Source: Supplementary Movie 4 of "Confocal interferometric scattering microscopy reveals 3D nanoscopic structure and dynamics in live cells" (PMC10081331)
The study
The authors adapt a commercial laser scanning confocal microscope so that light scattered by structures in live cells interferes with light reflected from the cover glass (445 nm laser). This gives label-free images, which they compare with confocal fluorescence recorded at the same time.

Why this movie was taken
It belongs to the part on microtubules and their surroundings at the cell periphery. A live COS-7 cell (African green monkey kidney) expresses mEGFP-tubulin (microtubules) and CytERM-mScarlet (endoplasmic reticulum, ER). Single panel, one focal plane held by focus lock, 37 °C; for these experiments iodixanol was added to bring the medium's refractive index close to that of cytoplasm. Grey is background-corrected C-iSCAT contrast; an object can look dark or bright depending on its height. The caption gives cyan for microtubules and magenta for ER, but the first and last frames are grey only, so any colour overlay is uncertain. About 1 frame per second, 58 frames, no printed clock. Scale bar 2 µm.

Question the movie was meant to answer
Which structures at the cell periphery can be made out by C-iSCAT, and how, if at all, do they move or change over time?

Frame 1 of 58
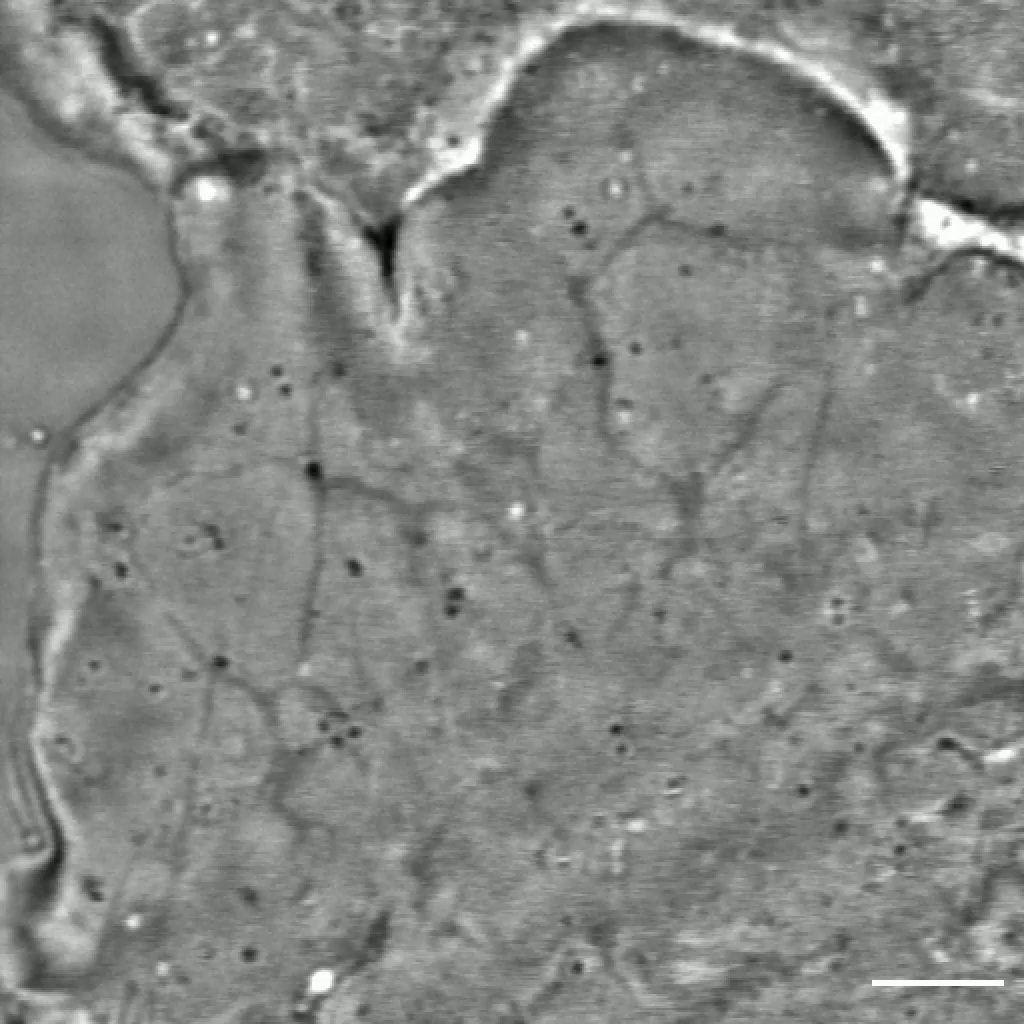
The thin outer margin of a COS-7 cell works as a trafficking zone, where microtubules carry motor-driven vesicles and help spread the ER. ER tubules are drawn out by motors or by growing microtubule tips, and they fuse into a network of three-way junctions that is constantly remodelled. Beneath the plasma membrane, actin shapes the edge and drives protrusion or retraction. The experiment asks which of these parts can be recognised from scattering alone, and which of them move within a minute.

At the start, the cell is spread flat against the glass, with its free edge curving along a smooth, cell-free area. A broad rounded lobe and a narrow cleft face more textured material, probably a neighbouring cell. Inside, curved strands branch and meet at junctions with wider nodes, as peripheral ER does. The straighter strand running lengthwise behind the cleft is ER as well: in the paper's close-up of this same region, CytERM-mScarlet follows it and the polygon it borders. There mEGFP-tubulin runs in straighter lines, alongside parts of the ER but also across the polygon, where scattering shows almost nothing. Compact dots, some beside or on the strands, are probably vesicles, other small organelles or clathrin-coated pits. Dark and bright dots need not differ in kind, since height sets the contrast. One frame cannot show whether any dot is being transported or whether the edge is advancing.

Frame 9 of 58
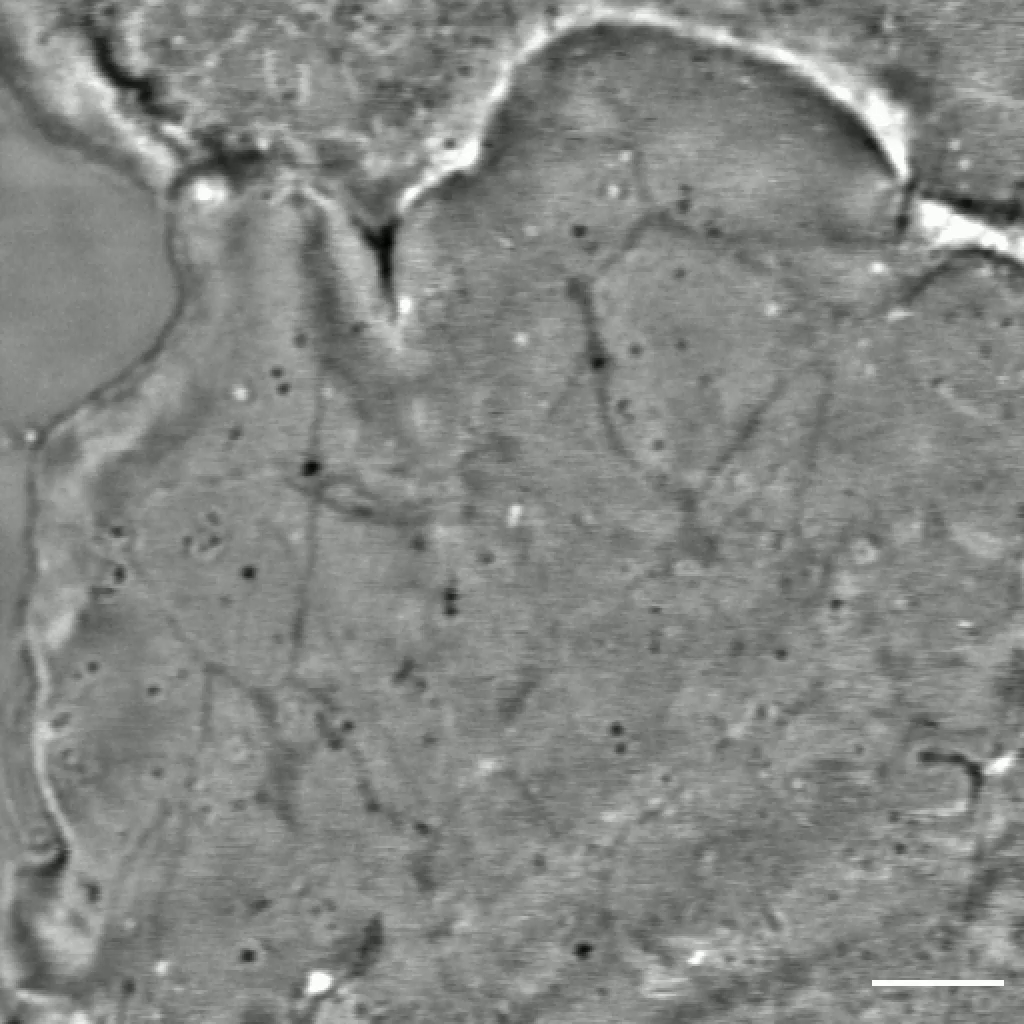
Within about 8 s the peripheral ER has rearranged, while many of the neighbouring organelles have stayed put. Beside the node behind the cleft, one tubule has become two roughly parallel ones; a tubule was probably drawn out alongside the first or a junction slid along it, though neither step is resolved. Under the large lobe, a tubule can now be followed down to the next junction, either through extension and fusion or because it settled into the focal plane. The lengthwise ER tubule through the node has kept its straight course, so it is probably held taut or lies along a microtubule.

The vesicles behave differently from one another. Some pairs hardly move, as if tethered. One dark vesicle beside the lengthwise tubule disappears after about 3 s; a dark spot shows near the node a second later, and then one about 2 µm away on the tubule's other side. This may be one fast cargo crossing the ER, but frames a second apart cannot prove that it is the same body. Deeper in the cell, a thicker organelle, perhaps a mitochondrion, has bent into a hook. The lobe is stationary, but the concave stretch of the free edge has crept outward by roughly a tenth of a micrometre, consistent with slow actin-driven protrusion.

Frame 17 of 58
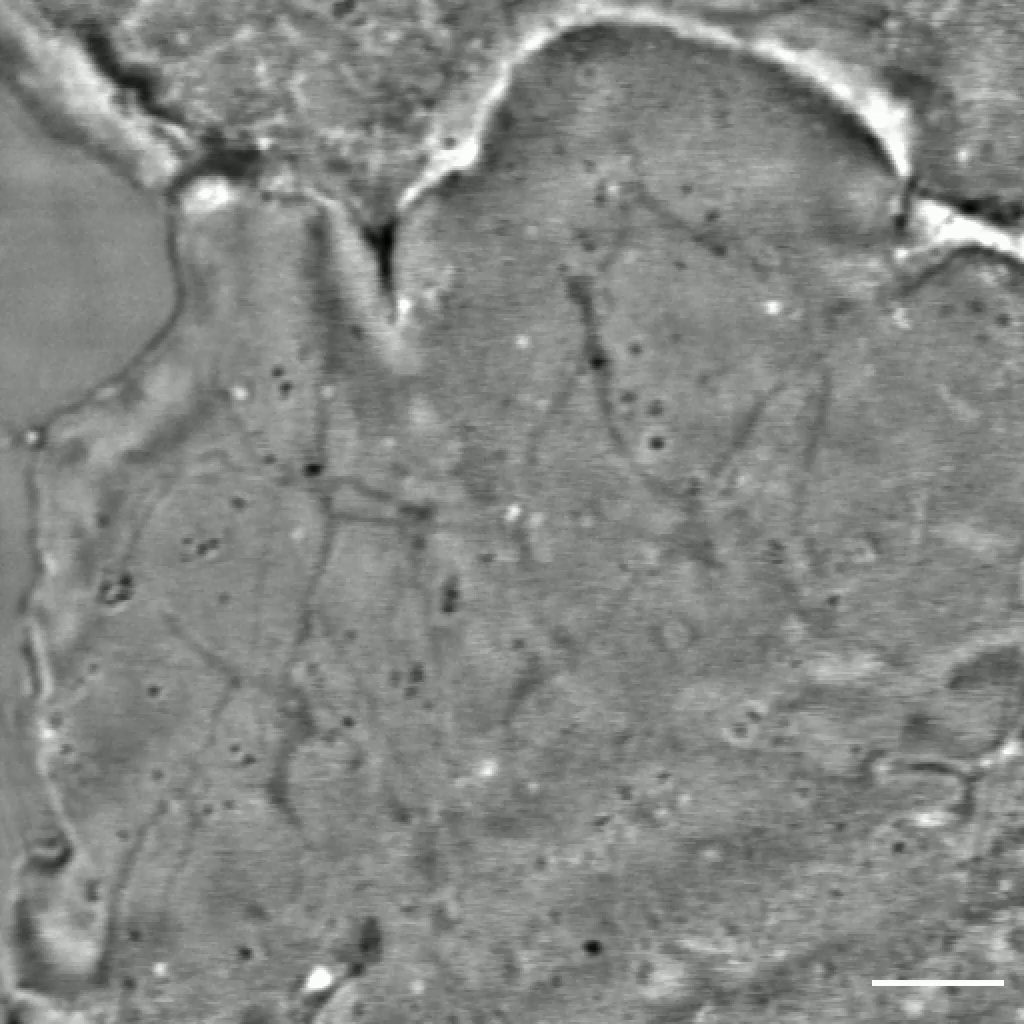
The peripheral ER keeps rearranging by sliding and tightening its junctions. Behind the cleft, the two parallel tubules now form a small closed loop: both meet at a node deeper in the cell, while the lower one joins the lengthwise ER tubule about half a micrometre below the original node. The lengthwise tubule bows toward that attachment, as expected when one membrane tubule under tension pulls on another through a shared three-way junction. In other COS-7 cells, tension makes ER junctions slide in this way (PMC11494354). Under the lobe, the arched tubule has straightened as its lower side limb faded, probably because the limb detached and membrane tension pulled the rest taut, unless the limb simply left focus.

The hooked, possibly mitochondrial organelle has extended its free end unevenly, by roughly half a micrometre at most, while its branch point stayed anchored. One vesicle pair vanished within about 3 s, yet other vesicles remain in place, including one fixed on an ER strand. The concave stretch of the free edge shows no clear further advance, while a more distant stretch has begun to draw inward by about a tenth of a micrometre.

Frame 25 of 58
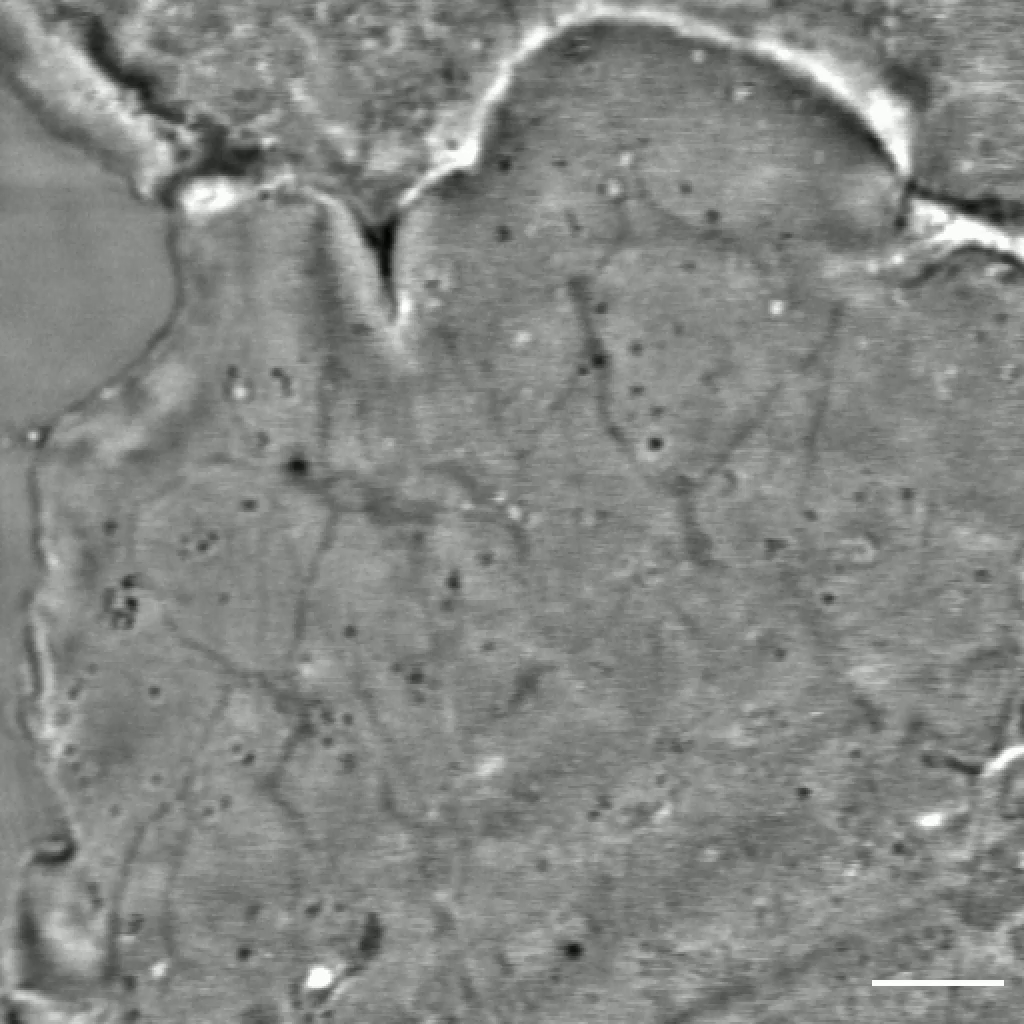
The peripheral ER is closing a small loop. Behind the cleft the two tubules stayed separate for most of the interval. In the last second their gap filled into one thicker, wedge-shaped junction, probably as the tubules zippered together or the space between them became a tiny sheet, though a shift in height could also blur them together. In the same second the dark body at the original node moved about a third of a micrometre sideways, off the lengthwise tubule, so it was more likely a vesicle resting there than part of the ER itself. Under the lobe, a slanting tubule now appears to reach its neighbour, possibly a new junction.

The hooked organelle did not simply extend: its free arm shortened to near the branch point, reappeared at about 1 µm within a second, then shortened slightly again, suggesting a flexible arm swinging through focus. The vesicle fixed on its ER strand under the lobe stays put, while a small cluster near the free edge rearranges locally. The edge is not uniform: the concave stretch barely moves, but the stretch farther from the cleft continues to draw inward, by another tenth of a micrometre or slightly more, which looks like slow local retraction, although a sloping membrane that flattens could look similar.

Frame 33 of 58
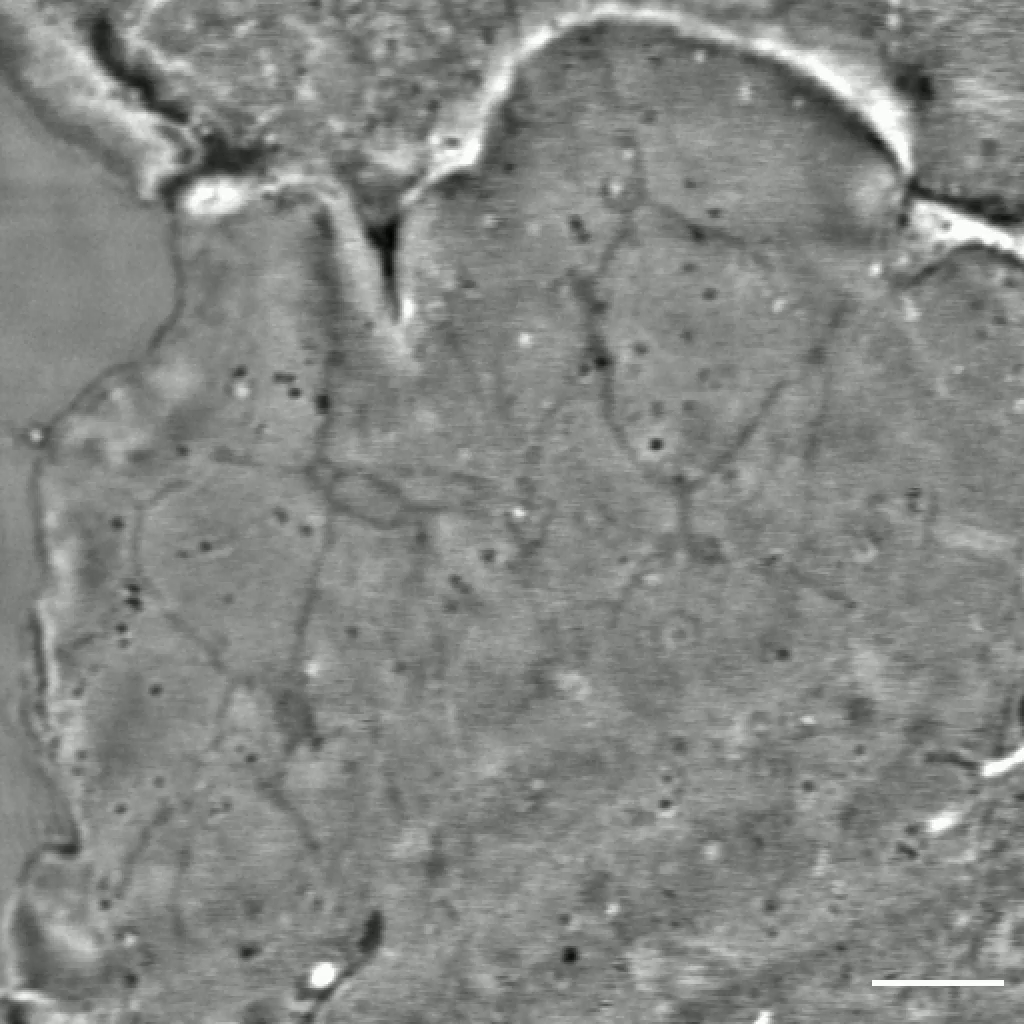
A vesicle has been transported over a distance that can be followed, and it already reverses. The dark body beside the original node ran about 1.6 µm toward the cleft in roughly 5 s, in steps: its fastest second covered nearly 0.8 µm, followed by a one-second halt and a further run. It then jumped back about 0.6 µm within a second and parked beside the lengthwise ER tubule. Stop-and-go movement with a reversal suggests kinesin and dynein acting on one cargo along a microtubule; in reconstituted systems those two motors alone are enough to produce runs, pauses and reversals (PMC10662051).

The ER loop is open again, with a clear gap within about 3 s, so its merging was brief or only blur. Where the vesicle had sat, the original node opens into a tiny ring of ER, a separate small loop in which the tubules meet. Under the lobe, the arched tubule again has a side limb, completing a larger polygon, so the limb either reattached or came back into focus.

Near the free edge, the clustered vesicles have spread into a short row, perhaps along a shared track. The vesicle under the lobe stays fixed, and the distant stretch of the edge continues its slow inward drift.

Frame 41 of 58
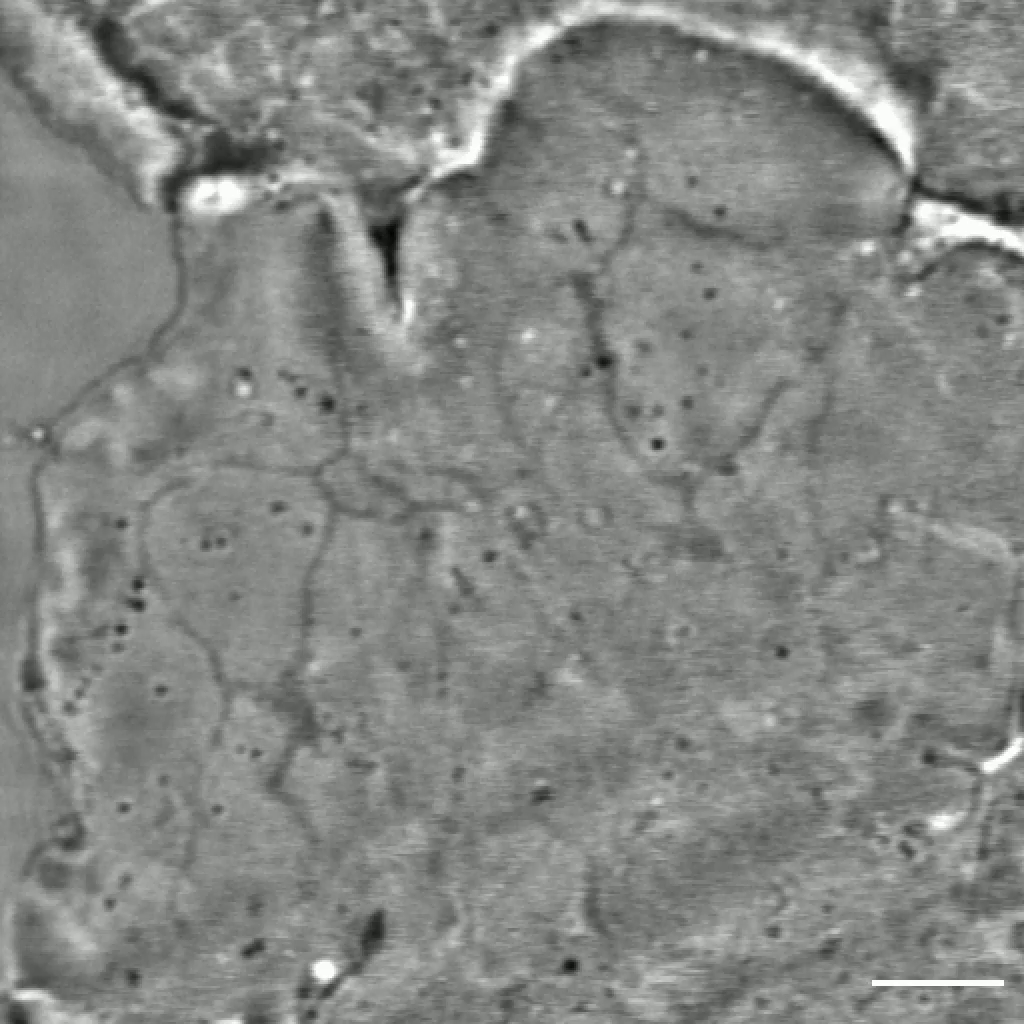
The peripheral ER keeps shifting its junctions while the vesicles around it stay put, so the two are only loosely coupled here. Toward the cleft, the lengthwise ER tubule has bowed about 0.3 µm sideways, but the vesicle parked beside it did not follow. The vesicle is therefore probably held by something other than that tubule, perhaps a microtubule or the actin cortex. The small loop stays open. Between it and the free edge, tubules now form a smooth, continuous arch, as tension would produce after a junction slid or two tubules fused. Under the lobe, the polygon's stem and part of its slanting side have faded, through detachment or loss of focus.

Near the free edge, the row of vesicles has lengthened to about 2 µm, strengthening the case for a shared track, though no single vesicle can be followed along it. The hooked organelle's short arm persists, and a thin curved link to the bright body below suggests one organelle spanning different heights. The edge is remodelling unevenly: the stretch farthest from the cleft has drawn in by another 0.2 µm or so, while the concave stretch nearer the cleft has edged outward.

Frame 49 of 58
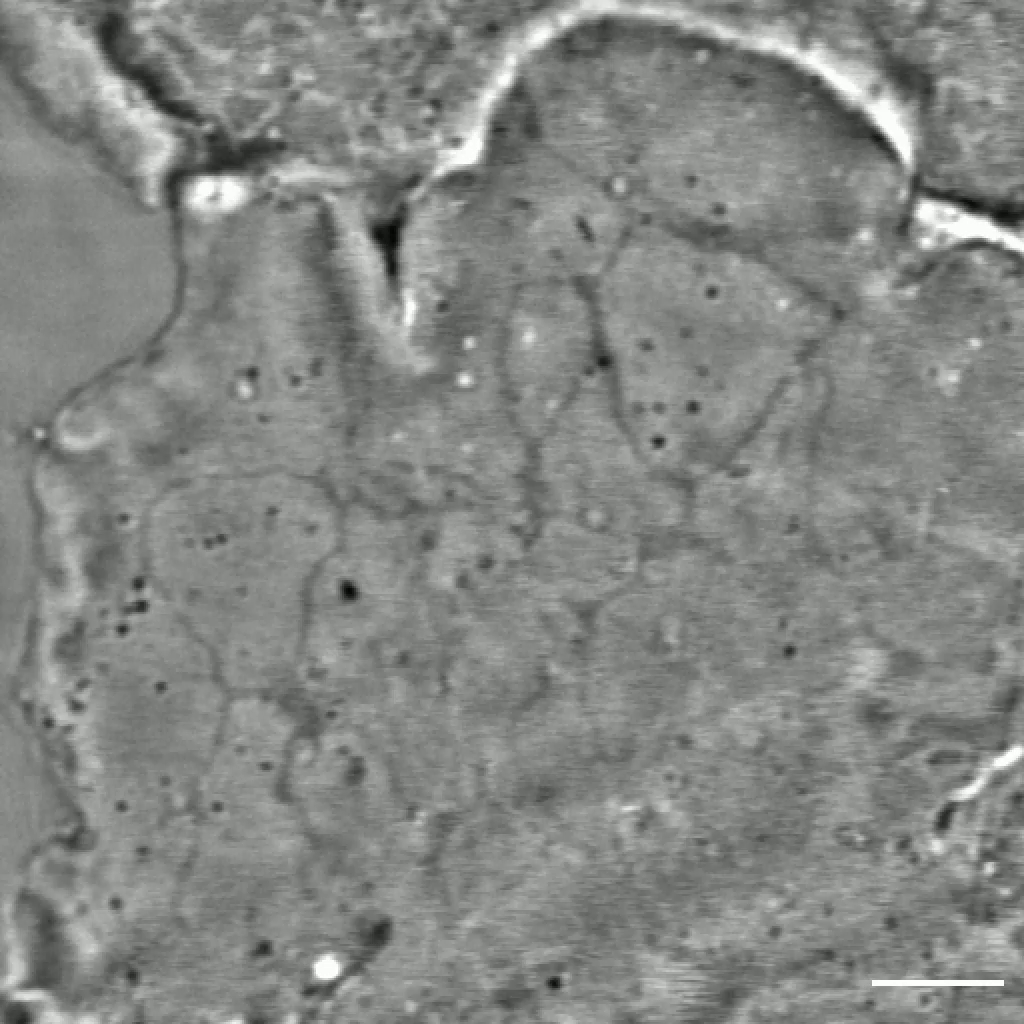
The parked vesicle has started moving again, now in reverse. Within about 4 s a dark body, apparently the same one, travels nearly 3 µm from beside the cleft into the cell. It covers almost 2 µm in the first second, then slows to roughly 0.3–0.5 µm/s. It passes the small loop, then leaves the lengthwise ER tubule. Beyond the loop its path lies within about 0.15 µm of a tubulin line recorded at the start of the movie, and clearly off the ER, so a microtubule is the likely track, although that line may have shifted in the meantime. Inward direction favours dynein. As the vesicle passes, the ER tubule bulges sideways and the loop blurs, so cargo and ER may touch briefly.

Under the lobe, the ER closes two polygons. In one second the upper tubule becomes traceable over a further 1.5 µm or so and meets the slanting tubule. That is fast for growth, so an existing tubule probably swung across or came into focus. On the other side of the upright strand, a new arched tubule becomes clear over a few seconds and encloses a second, smaller polygon.

The hooked organelle's bright body is replaced by a continuous rod with a dark tip, strengthening the case for one bent, possibly mitochondrial organelle changing height. The edge still draws in at its far stretch and pushes out along the concave one.

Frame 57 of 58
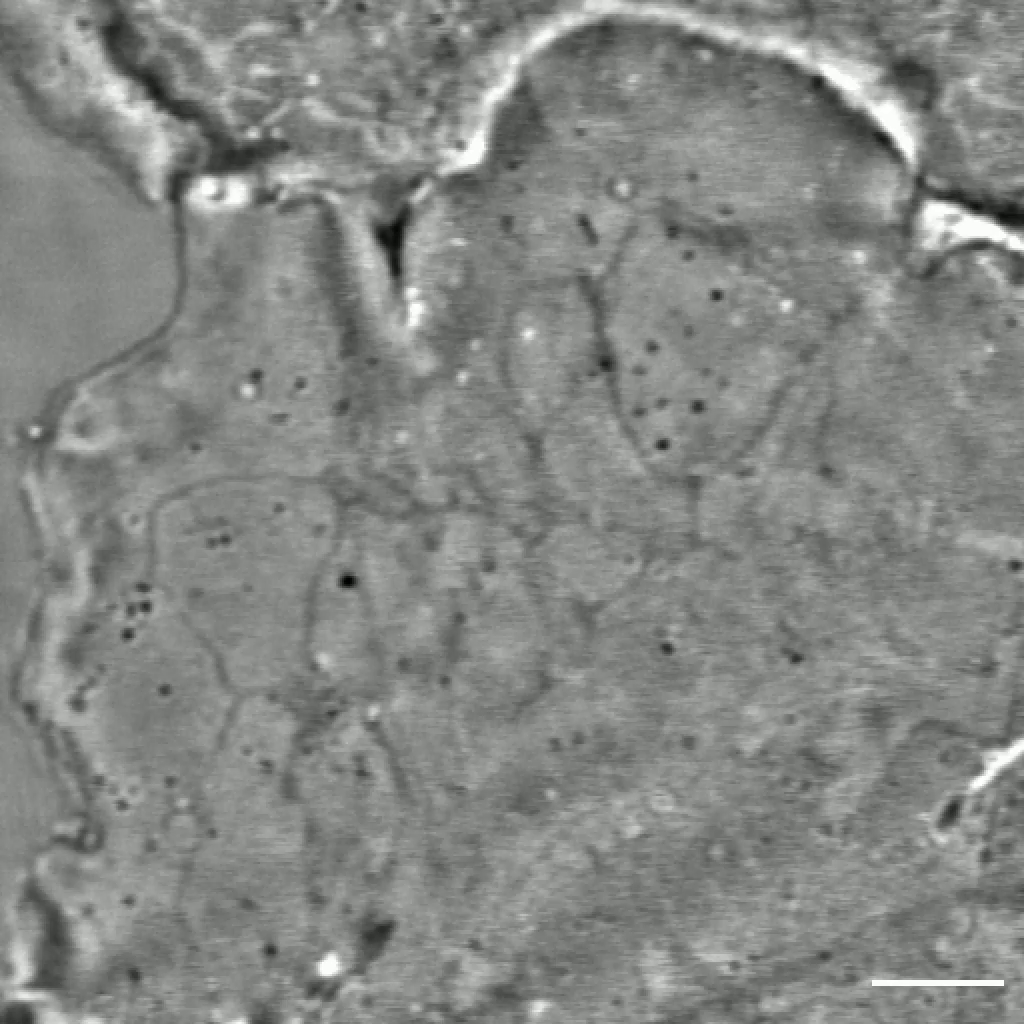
The peripheral ER loses sight of one side of the polygon under the lobe, while the smaller polygon beside it persists. The large polygon's upper tubule spans the gap for about 4 s. It then fades within one or two seconds to a short, thick stub near its inner end, while the slanting tubule stays. The recent contact may have come apart and the membrane recoiled, but in the last seconds a faint line again follows the old course, so the tubule may only have changed height. Behind the cleft, the arch persists as the lengthwise tubule above it fades, and a curved tubule becomes clear beyond the small loop.

The transported vesicle has parked again, moving at most about 0.2 µm in 8 s. Run, pause, reversal and renewed pause suit intermittent motor engagement or tethering. Vesicles under the lobe and near the free edge keep their relative positions; deeper in, one darkens in place, probably entering focus.

The possible mitochondrion's rod stays continuous while its dark tip briefly gains a bright rim, then tilts, again suggesting a change in height. The concave stretch of the free edge pushes outward by a further 0.1–0.2 µm in places, while the inward movement farther along has nearly stopped.

